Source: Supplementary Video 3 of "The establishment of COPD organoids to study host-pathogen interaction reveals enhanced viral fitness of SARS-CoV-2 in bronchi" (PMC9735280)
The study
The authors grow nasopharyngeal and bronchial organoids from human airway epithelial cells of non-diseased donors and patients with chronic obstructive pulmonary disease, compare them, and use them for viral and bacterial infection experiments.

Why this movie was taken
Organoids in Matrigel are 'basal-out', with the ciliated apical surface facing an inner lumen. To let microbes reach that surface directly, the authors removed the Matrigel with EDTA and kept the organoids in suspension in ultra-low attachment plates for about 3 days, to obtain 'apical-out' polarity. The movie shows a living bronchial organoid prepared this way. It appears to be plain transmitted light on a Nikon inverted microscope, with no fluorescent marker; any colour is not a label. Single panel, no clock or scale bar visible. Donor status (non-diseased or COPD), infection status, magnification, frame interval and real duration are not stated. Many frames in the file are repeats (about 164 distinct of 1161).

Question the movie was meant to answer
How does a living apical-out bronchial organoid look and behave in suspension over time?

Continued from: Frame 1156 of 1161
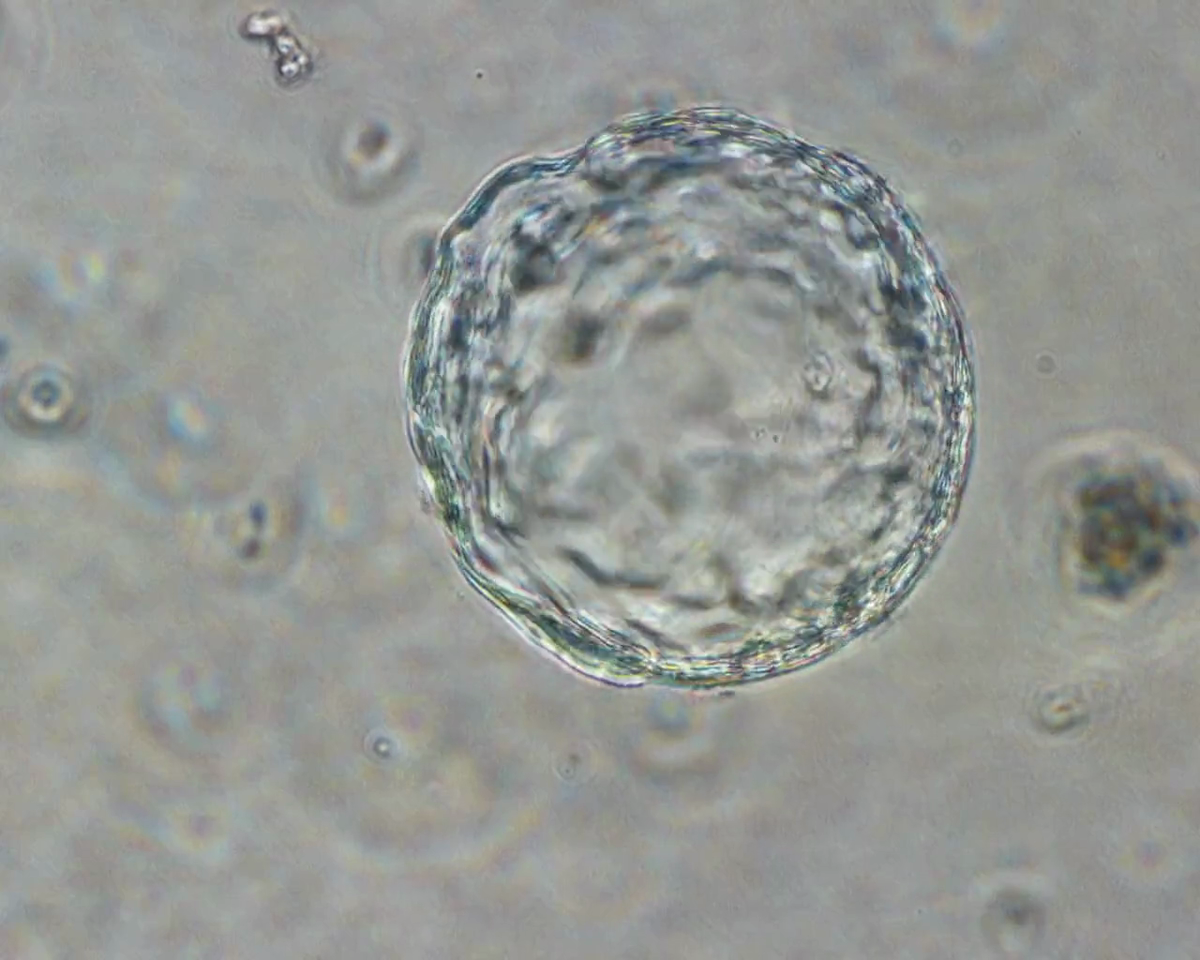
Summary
The bronchial epithelium is a closed shell of joined cells. With the Matrigel removed, cells lose their outside basal cue, and in other epithelia this lets the apical face move outward. Multiciliated cells there could push on the medium with dynein-driven cilia, and junctions would spread that force through the shell.

In this movie the shell turned in one direction from frame 1 to 1156, roughly 260 degrees in total, with little drift and a steady average rate per frame. Viscosity would stop a passive spin almost at once, so force was probably generated throughout. Surface domes low on the wall at frame 340 were carried along the flank by 619 and 811 and left profile near the top by 1156, while a notch just ahead of them persisted. Most apparent shape changes fit a folded, slightly oval shell turning on a tilted axis. The outline's diameter varied by only a few percent, with no clear filling, collapse or rupture. The movie has no clock, so real speed is unknown.

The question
The movie answers partly. A living organoid in suspension looks like a closed, hollow, unevenly folded ball, and it spins persistently as one body; frames 1, 340, 619, 811 and 1156 show this clearly. The spin favours apical-out polarity, at least in patches, because cilia beating only inside a sealed lumen could not sustain it. In the authors' movie of basal-out organoids, the contents of the largest one swirl while its wall stays still, although surrounding gel could also hold it. The authors caption the present movie as self-rotating with outwardly oriented cilia, and in earlier work apical-out nasal spheroids from healthy donors also spun by ciliary beating (PMC5364668).

The cilia themselves are not proven here. Short bristles near frames 475 to 535 and a flank tuft near 1057 to 1127 ride with the wall and change pose from image to image, as undersampled beating would, but no beat cycle is resolved and neighbouring bodies reveal no flow. Collective crawling over the plate is less likely but remains possible without real time. With one organoid of unstated donor and infection status, the movie says nothing about COPD or infection.

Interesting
The spin never visibly reversed. Randomly oriented cilia would largely cancel, so outward cilia may share a beat bias, or ciliated patches may be uneven. I am confident of the rotation but only moderately of this cause. High-speed imaging, live cilia labelling and a dynein inhibitor such as ciliobrevin would test it; blocking actomyosin would test crawling.

The wall stayed folded and domed while overall size held. This could mean low lumen pressure, or excess wall left by eversion or local cell extrusion. Confidence is moderate for the folds and low for the cause. Three-dimensional membrane imaging, with forskolin or amiloride to alter ion transport, would help; ZO-1 and acetylated tubulin staining would map the outer face.

The nearby compact cluster did not spin. It may lack outward cilia, be stuck to the plate or be dead. Its stillness is certain, its cause unknown; some healthy ciliated nasal spheroids also beat without rotating (PMC5364668). Viability dye, cilia staining and gentle agitation would distinguish these, and added beads at matched depth would measure flow around both.

